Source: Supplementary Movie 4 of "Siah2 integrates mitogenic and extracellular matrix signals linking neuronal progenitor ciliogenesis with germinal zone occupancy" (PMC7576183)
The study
The authors ask how progenitors in the developing cerebellum respond to the mitogen Sonic hedgehog (Shh) and to their surroundings, and test the roles of Ras and the ubiquitin ligase Siah2 using cultured cells and slices.

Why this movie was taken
It belongs to a confocal time-lapse ciliogenesis assay (Movies 2-5). Cells from postnatal day 7 wild-type mice were nucleofected with three constructs: Venus-Arl13b (primary cilium; green), Kusabira orange-geminin (nuclei in S-G2-M; red) and nuclear BFP marking shRNA expression (blue). Nuclei with both red and blue look magenta; colours are inferred from the fluorophores. The four conditions were control shRNA without or with Shh-N, and Ras (H+N) or Siah2 shRNA with Shh-N. The file does not say which is shown; by order it is probably Ras shRNA with Shh-N. Single panel, printed clock 00:00:00 to 09:54:52 (hours first); the paper states 7 min intervals, but the number of frames may not match, so more than one clip is possible. Scale bar 10 µm.

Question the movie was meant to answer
What happens to the primary cilium as a labelled cell goes through the cell cycle and divides, and do the daughter cells have cilia?

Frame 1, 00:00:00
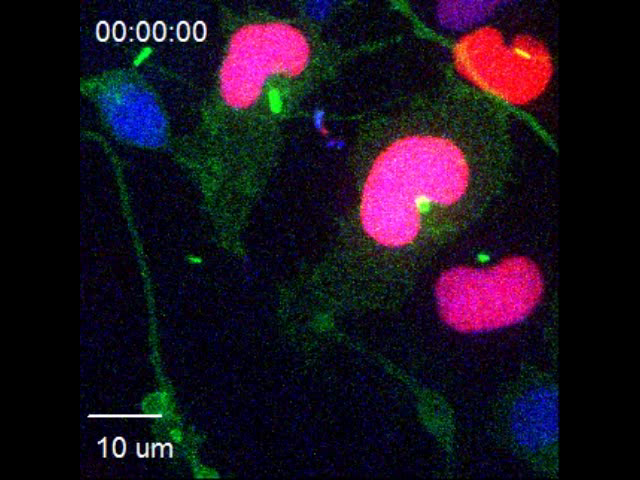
Granule neuron progenitors divide in response to Shh, which they sense through the primary cilium, a single membrane-covered projection built on the mother centriole. In other work, Shh relieves Patched inhibition of Smoothened, which accumulates in the cilium and drives Gli-dependent proliferation. Because the same centrioles must serve the spindle poles, a cell usually dismantles or internalises its cilium around mitosis, and its daughters must rebuild it to sense Shh again. The experiment asks whether they do, probably here with Ras depleted and Shh-N present.

At the start, several cells are in S, G2 or early M and still ciliated. Three nuclei carry both strong geminin and the BFP shRNA marker, and their smooth, intact outlines argue against mitosis having begun. Geminin alone cannot separate S from G2. Each nucleus is indented, with an Arl13b-positive cilium in or beside the notch, as expected if the centrosome occupies that pocket. The central cell's cilium is a compact spot, either short or viewed end-on, while the upper cell's is a rod about 3 µm long. Another geminin-positive nucleus lacks evident BFP and also carries a rod-like cilium, so it may be an internal non-knockdown comparison. BFP-positive nuclei without geminin are probably in G1 or G0; a rod-like cilium lies near one, but which cell owns it is unclear. These nuclei, up to about 15 µm across, are large for granule progenitors, probably because the cultured cells have flattened, although another cell type is possible.

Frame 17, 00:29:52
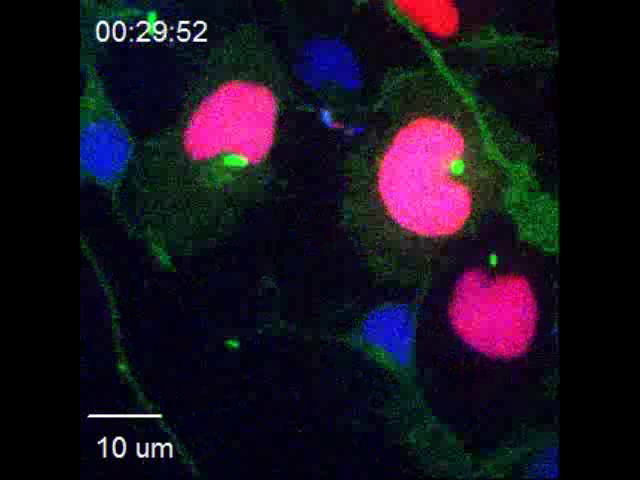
The three geminin-positive, BFP-marked progenitors remain ciliated and in interphase over this half hour. Their geminin stays high and their nuclear outlines intact, making the earlier suggestion of early M less likely.

Their nuclei are not still. They turn and reshape, while each cilium stays in or just outside its notch. In the central cell, notch and cilium swing together to one side, which fits a nucleus coupled to its centrosome, probably through microtubules, dynein and LINC complexes. The upper cell's cilium shrinks to a stub, then is again a rod about 3 µm long. This is probably tilting rather than disassembly and regrowth, so a compact spot cannot be read as resorption.

A BFP-positive, geminin-negative cell moves its nucleus in a burst: the nucleus follows a swelling in its process, advances roughly 15 µm in about 10 minutes, then stalls. Granule neurons elsewhere migrate this way, with dilation and centrosome leading, so this may be a postmitotic neuron.

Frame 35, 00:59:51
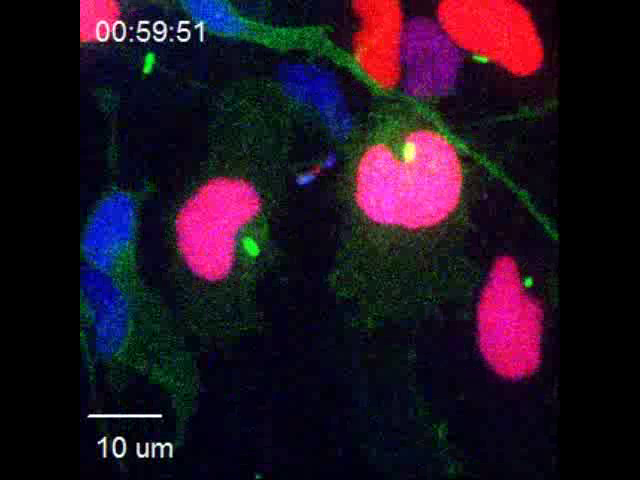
The three BFP-marked progenitors still hold high geminin, intact nuclei and cilia, so none enters mitosis by one hour. Their nuclei keep turning with the centrosome. In the central cell, notch and cilium swing about 90° together, mostly within 15 minutes, and the cilium opens from a spot into a short rod. This favours the end-on view over a truly short cilium. The upper cell's nucleus turns more gradually and moves through its cytoplasm; the cilium starts ahead of it and ends beside it, so the centrosome is not steadily leading. The third nucleus elongates, perhaps squeezed by its own cytoskeleton.

A geminin-positive cell without evident BFP comes into view with a rod-like cilium at its nucleus, suggesting that keeping a cilium in S-G2 does not require the knockdown. Its neighbour has BFP but weak geminin, possibly early S.

A BFP-positive, geminin-negative cell migrates about 20 µm along its process and leaves, with its fastest stretch in mid-journey, again like a neuron.

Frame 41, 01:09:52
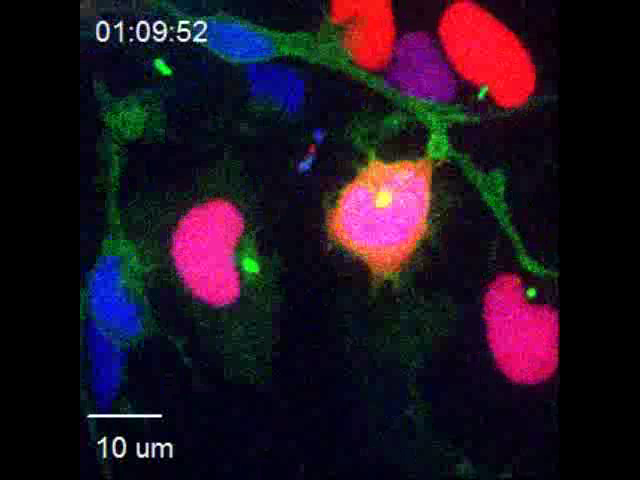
The central progenitor has entered mitosis, with its Arl13b signal still in place. In the last five minutes its nuclear envelope has broken down: geminin, confined to the nucleus at 01:04:51, now also fills the cytoplasm, the notch has gone, and the spread cell has pulled in to a compact body with short spikes, probably retraction fibres. Cdk1 normally drives both changes, dismantling lamina and pores while weakening adhesions and stiffening the cortex. BFP stays concentrated centrally, perhaps held by chromatin. This cell must therefore have been in late G2 or prophase shortly before.

Its cilium was short and thick in the notch five minutes earlier and is now a bright spot over the cell's middle. Breakdown thus did not require loss of the ciliary signal. In other neural progenitors, ciliary membrane is internalised with the mother centriole, but this view cannot separate that from a surface cilium seen end-on.

The other two marked progenitors remain ciliated and in interphase.

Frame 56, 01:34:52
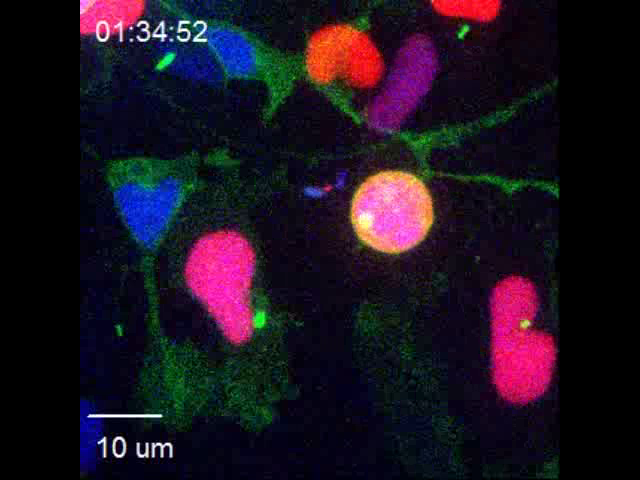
The central progenitor completes mitotic rounding and then waits, most likely in prometaphase or metaphase. It draws in its corners and retraction fibres to become a smooth sphere about 11 µm across by 01:24:52, then holds that shape. Actomyosin tension and osmotic swelling normally drive this, making room for the spindle. Geminin stays high throughout the cell; because APC/C destroys it around anaphase onset, the cell has probably not passed the spindle checkpoint. The chromosomes themselves are not resolved.

Its Arl13b signal persists as one bright spot. It crosses the cell within about ten minutes of the previous frame, then settles off-centre, just inside the margin. That would suit ciliary membrane retained near one spindle pole, but without a centrosome marker this is a guess.

The two interphase progenitors keep their cilia. In one, the nucleus holds its kidney shape, then in the last five minutes sends a tapered lobe toward the advancing cilium, suggesting centrosome-linked pulling. The other's nucleus folds more deeply around its cilium.

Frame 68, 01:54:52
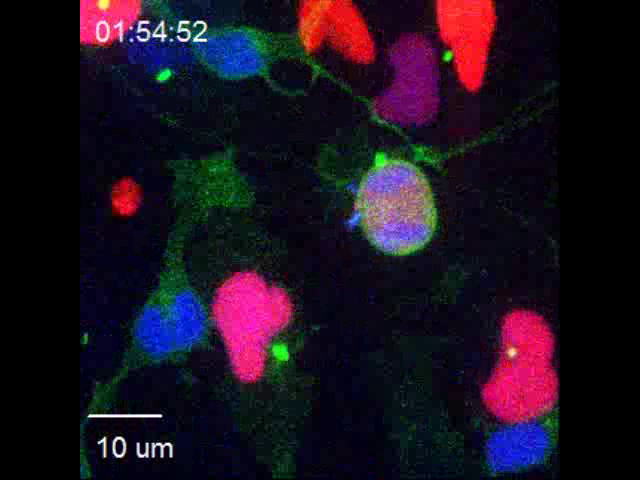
The central progenitor enters anaphase between 01:49:52 and 01:54:52, roughly 40 to 50 minutes after envelope breakdown. It stretches from a sphere to about 13 by 10.5 µm, and BFP, previously diffuse, concentrates in two zones toward its ends, probably marking separating chromatids. Geminin falls sharply over the same five minutes, leaving a weak signal mainly between the zones, as expected once the checkpoint is satisfied and APC/C targets geminin for destruction alongside securin and cyclin B. There is no furrow yet.

The Arl13b spot swings about a quarter turn around the cell before anaphase, then sits at one end of the new long axis, behind one BFP zone. This strengthens the earlier guess that it travels with a spindle pole as the spindle rotates, and one daughter would probably inherit it. It now lies at the cell edge, so it may be at the surface.

The two interphase progenitors stay ciliated. A BFP-positive, geminin-negative cell moves its nucleus about 15 µm along its process, with the nuclear notch mostly trailing, so a centrosome in that notch would not be leading.

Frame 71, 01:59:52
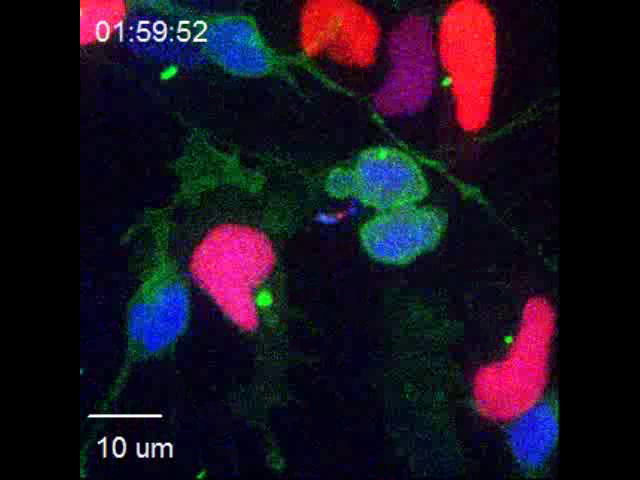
The central progenitor divides, and its Arl13b signal goes to only one visible daughter. Within five minutes, a furrow perpendicular to the anaphase axis pinches the cell into two daughters of similar size, about 10 µm wide, each with its own BFP mass. An actomyosin ring normally does this, positioned by RhoA signals from the spindle midzone. Abscission cannot be judged. Geminin falls to background in both daughters, as expected if APC/C stays active into G1. A rounded bulge on one daughter is probably a bleb that relieves cortical pressure.

The Arl13b spot, now smaller, remains at that daughter's outer pole, supporting travel with a spindle pole. It now lies just inside the outline, so the earlier surface position is uncertain. In other neural progenitors, the daughter inheriting ciliary membrane with the older centriole rebuilds its cilium first; the sister shows no spot yet.

One interphase progenitor's nucleus moves about 7 µm, its cilium following beside the tapered rear; the other's bends around its cilium.

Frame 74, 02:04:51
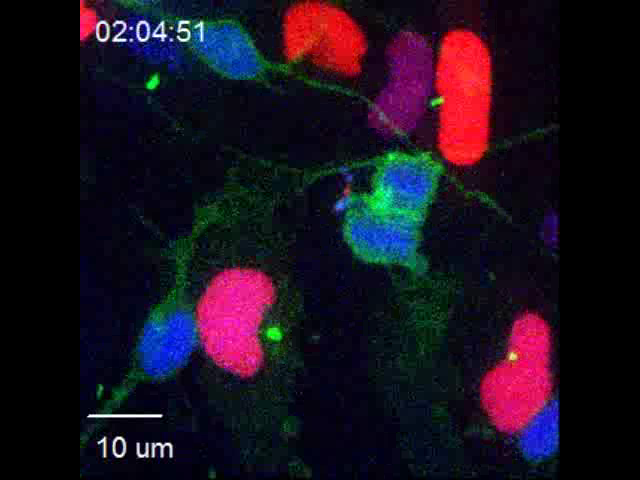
The two daughters leave mitosis and begin to respread. Their BFP has gathered into sharper, brighter masses with less in the surrounding cytoplasm, as expected when nuclear envelopes reseal and import resumes. Geminin stays at background, fitting early G1. The bleb is gone and the rounded outlines have become angular, with the daughters flattened together and short protrusions at the outer edges. Falling Cdk1 activity normally allows this readhesion. The pair has also turned by roughly 40°, perhaps through uneven traction. Whether they remain joined by a midbody cannot be seen.

Arl13b no longer forms one clear dot. A small focus remains at the first daughter's outer pole, possibly the inherited one, while a broader patch brightens near the contact. That patch is probably recycling or Golgi membrane, or membrane trafficked toward the division site, rather than a cilium. The sister still has no clear cilium.

The kidney-shaped progenitor's tapered lobe has rounded up within five minutes, its cilium beside the notch; the other's cilium now overlies its nucleus.

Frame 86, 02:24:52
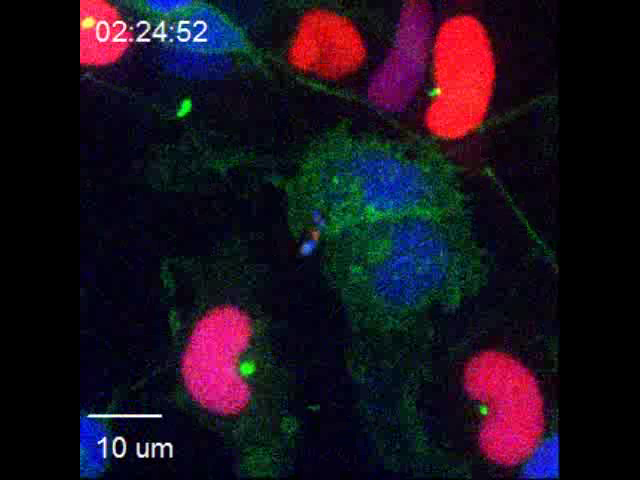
The two daughters spread quickly into early G1 without either building a clear cilium. In 20 minutes the pair widens from about 13 to 27 µm, mostly by 02:14:52, as ruffled edges extend, probably through Rac-driven actin and renewed adhesion. Their nuclei grow rounder and roughly double in area while BFP dims, as expected from nuclear import, chromatin decondensation and flattening. Geminin stays at background.

The earlier contact-side Arl13b patch gives way to a line where the daughters' membranes meet and diffuse patches beside both nuclei, supporting membrane traffic, perhaps Golgi or recycling compartments. In the upper daughter the small inherited focus can be followed at every time point to 02:19:52. About 1 µm across, and briefly rod-like at 02:14:52, it moves from the outer pole to beside the nucleus, then is barely visible by 02:24:52. This fits a remnant drawn inward with the centrosome and then dispersing, although loss of focus is possible.

The other two progenitors remain ciliated in interphase; one nucleus folds from elongated to kidney-shaped around its cilium. The migrating BFP-positive, geminin-negative cell advances about 5 µm, pauses, then moves roughly 13 µm more, the stop-and-go expected of a neuron.

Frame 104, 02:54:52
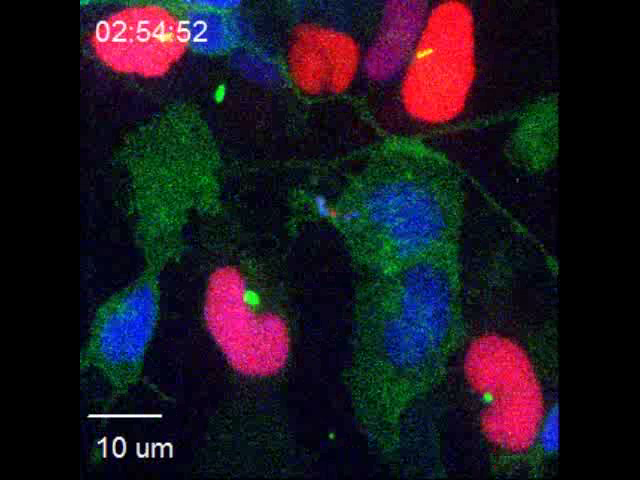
The two daughters remain in early G1 without a clear cilium, nearly an hour after furrowing. Geminin stays at background while the pair changes from a broad sheet to a longer, narrower one. Their nuclei move slightly apart, from about 11 to 13 µm between centres, and the lower one lengthens, perhaps under traction from each cell pulling away. The Arl13b line at their contact gives way to diffuse patches, mainly between the nuclei, which fits Golgi or recycling membrane; a very short cilium could be hidden there.

A BFP-positive, geminin-negative cell spreads a broad process, then its nucleus jumps about 16 µm in five minutes and stalls while the swelling moves on ahead. An Arl13b patch lies ahead of the nucleus before the jump, and a similar one sits at its rear notch afterward. If these are one centrosome-associated compartment, the nucleus overtook it, as reported in migrating granule neurons.

The geminin-positive progenitors keep their cilia; one nucleus advances about 6 µm, bending around its cilium.

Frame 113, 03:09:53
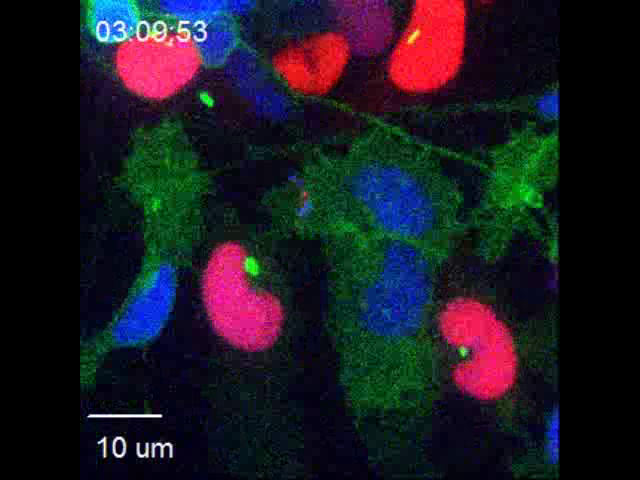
The two daughters stay in early G1 without a clear cilium, about 70 minutes after furrowing. Geminin remains at background, and their nuclei stay about 13 µm apart, so the earlier separation has stalled. The lower nucleus shortens and rounds, as if traction has eased, and a faint Arl13b line returns where the daughters touch, probably marking apposed membranes. Nearby geminin-positive progenitors still show bright cilia, so the absence is unlikely to be a general reporter failure, although the daughters may carry too short a cilium to resolve.

The BFP-positive, geminin-negative cell beside them reverses its cytoplasm: its broad swelling collapses to a thin process by 03:04:51 as cytoplasm fills the opposite side, then re-forms by 03:09:53, now with a small Arl13b focus. Its nucleus advances roughly 7 µm, then slips partway back, suggesting actomyosin contraction and unsettled polarity in a bipolar neuron.

One interphase progenitor's nucleus folds further around its cilium, into a C.

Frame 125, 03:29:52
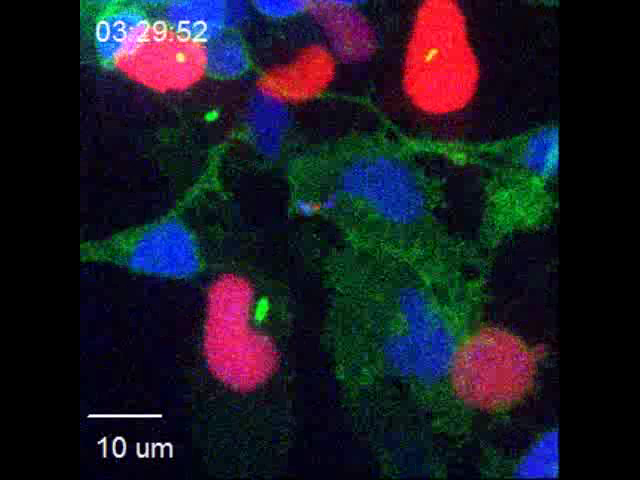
A second marked progenitor, the one whose nucleus had folded into a C, has entered mitosis. At 03:14:52 geminin is spilling into its cytoplasm while the nuclear region stays brighter and faintly notched, so envelope breakdown is probably just beginning. Five minutes later geminin fills the cell, which rounds into a sphere about 11 µm wide with a retraction spike or small bleb. Geminin persists, so it has probably not reached anaphase. As in the first division, Arl13b survives breakdown, remaining as a small spot at 03:19:52. It is then no longer clear, and loss, dispersal or movement out of focus are all possible.

The first pair's daughters still lack a clear cilium about 90 minutes after furrowing. Their nuclei separate again, steadily from about 13 to 21 µm, and the lower one tapers toward its sister, suggesting the cells are crawling apart.

The neighbouring neuron-like cell thins its broad process again as its nucleus moves about 8 µm and turns triangular. The remaining kidney-shaped progenitor keeps its rod-like cilium.

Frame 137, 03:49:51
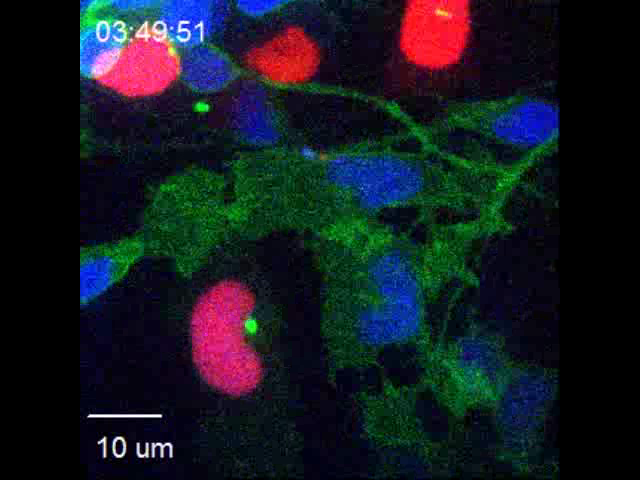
The second marked progenitor completes mitosis, about 25 minutes from envelope breakdown to geminin loss, compared with 40 to 50 minutes in the first division. It remains a sphere with high geminin at 03:34:52, then dims and elongates by 03:39:53, consistent with APC/C activation around anaphase onset. By 03:44:52 geminin is at background and two BFP masses lie about 9 µm apart.

Its Arl13b spot reappears at the cell's edge at 03:39:53 and ends at the outer pole of one daughter, so its earlier disappearance was probably movement out of focus. This repeats the one-sided inheritance of the first division. By 03:49:51 the spot has given way to a diffuse patch around that daughter's nucleus, though neighbouring cytoplasm may contribute. Neither daughter has a clear cilium.

The first pair also lacks a clear cilium at 110 minutes. Their nuclei return from 21 to about 16 µm apart, weakening the idea of steady separation. The lower nucleus is notched around Arl13b haze, perhaps a centrosome-Golgi pocket.

The remaining kidney-shaped progenitor's cilium now appears compact, possibly tilted; its envelope is intact.

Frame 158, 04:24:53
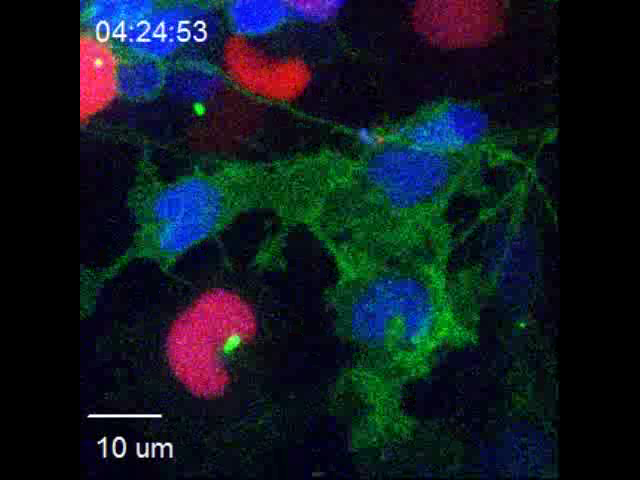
A daughter of the second division now holds a discrete Arl13b focus. A dot just under 1 µm across appears by 03:54:51 and persists beside its dim nucleus at 04:24:53, about 40 minutes after division. It could be inherited ciliary membrane or a very short cilium. The first pair shows only haze at about 145 minutes; the lower nucleus turns its notch by roughly 90°, with haze in it, supporting a centrosome-Golgi pocket.

A ciliated cell that began with neither geminin nor BFP now has a faintly geminin-positive nucleus. The signal beside its cilium was flat for the first two hours, has climbed since about 02:30, and is now about four times the starting level. This probably marks entry into S phase with the cilium kept, although a slow change of focus could contribute.

A geminin-positive cell without evident BFP probably goes through mitosis. Its ciliated, oblong nucleus gives way to a uniform 11 µm disc by 04:04:51, and geminin drops sharply as it widens at 04:24:53, consistent with APC/C activation around anaphase onset. Its cilium is last seen at 03:54:51, but may be out of focus.

The kidney-shaped progenitor stays in interphase, its cilium alternating between dot and rod, supporting tilt. The neuron-like cell's nucleus jumps about 14 µm into its broad swelling within five minutes, then stalls.

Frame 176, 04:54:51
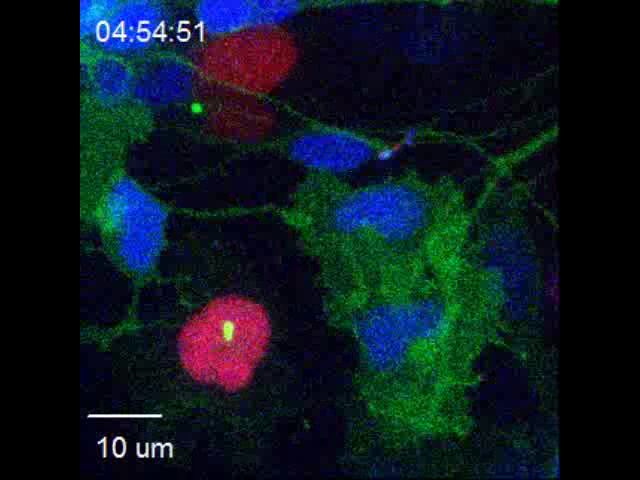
A geminin-positive cell without evident BFP enters mitosis between 04:49:53 and 04:54:51. Its nucleus, crescent-shaped for most of the interval, gives way to a larger, dimmer, smooth body about 13 by 9 µm, as expected when envelope breakdown releases geminin into the cytoplasm. At the field edge, a rounded geminin-positive cell with some BFP loses geminin within about 10 minutes, probably at mitotic exit, while its Arl13b spot lasts through most of the decline. The earlier presumed anaphase cell also falls to background.

The kidney-shaped progenitor stays in interphase: its nucleus closes its notch until the cilium, still a 2–3 µm rod, overlies it.

The first pair still shows only haze in its nuclear notches at about 175 minutes. The second division's daughter retains a faint dot that does not lengthen, so it may be a remnant.

The neuron-like cell thins its broad connection by 04:44:52 and shifts cytoplasm between opposite sides, suggesting unsettled polarity. Another BFP-positive, geminin-negative cell's nucleus travels about 17 µm along a process, fastest from 04:39:51 to 04:49:53.

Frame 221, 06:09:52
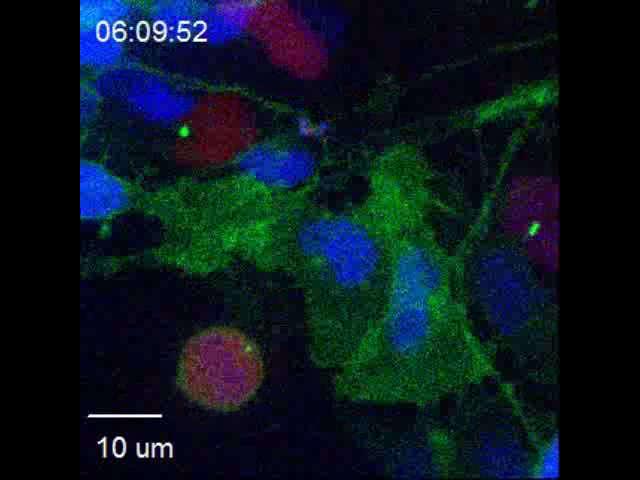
The kidney-shaped progenitor, last of the three marked cells followed from the start, enters mitosis between 05:34:52 and 05:39:52, when geminin spills out of a nucleus still intact five minutes earlier. It rounds into a sphere about 11 µm wide that still holds geminin at 06:09:52, so it has probably not reached anaphase. Its ciliary rod, still about 3 µm long at 05:29:52, is a dot of about 1.3 µm at 05:34:52, before the envelope breaks down. The dot lies at the cell's outer margin at 05:39:52, is under 1 µm at 05:44:51, then is unclear until a small spot returns near the margin by 06:04:52. This fits shortening or internalisation just before mitotic entry, although a rod turning end-on or leaving focus would look similar. A faint Arl13b rim appears too, perhaps from ciliary membrane dispersing, or simply from rounding concentrating reporter already at the cell surface.

The mitotic cell without evident BFP loses its geminin signal by 05:29:52, probably by mitotic exit, although it may have left focus. The second division's daughter loses its Arl13b dot from view by 05:04:52, with no sign of growth into a rod.

The first pair still lacks a clear cilium about 250 minutes after furrowing; their nuclei part to about 24 µm, then return to about 12 µm, and the lower one becomes constricted. The neuron-like cell rapidly refills a broad process, again suggesting unsettled polarity.

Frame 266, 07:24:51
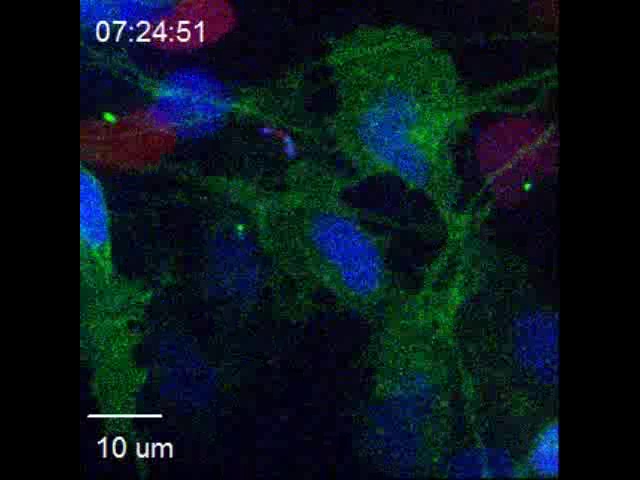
The kidney-shaped progenitor divides, and again one side takes the Arl13b spot. At 06:14:52 it is in anaphase, stretched to about 16 by 10 µm with BFP at both ends, and its geminin has fallen by more than half in five minutes, consistent with APC/C activation about 30 to 40 minutes after envelope breakdown. The Arl13b spot, bright again at about 1.5 µm, sits at one pole, so its near-disappearance during mitosis was at least partly movement out of focus. By 06:19:51 geminin is at background, two dim BFP nuclei lie about 8 µm apart and the dot is briefly lost.

A faint dot returns in one daughter at 06:24:52, and from 06:29:52 a bright one on its outer side persists for the rest of the interval. It stays with that daughter's nucleus, which becomes the upper one as the two part to about 16 µm. It may be a short cilium on the inherited centriole, or retained ciliary membrane; it never lengthens, shrinks below 1 µm and is fainter by 07:24:51. The sister shows none.

The first pair still lacks a clear cilium 325 minutes after furrowing. The constricted nucleus climbs past its sister, and a gap opens as the cells spread apart. Nearby geminin-positive cells remain ciliated, while the neuron-like cell withdraws and re-forms its broad process, now in a new direction.

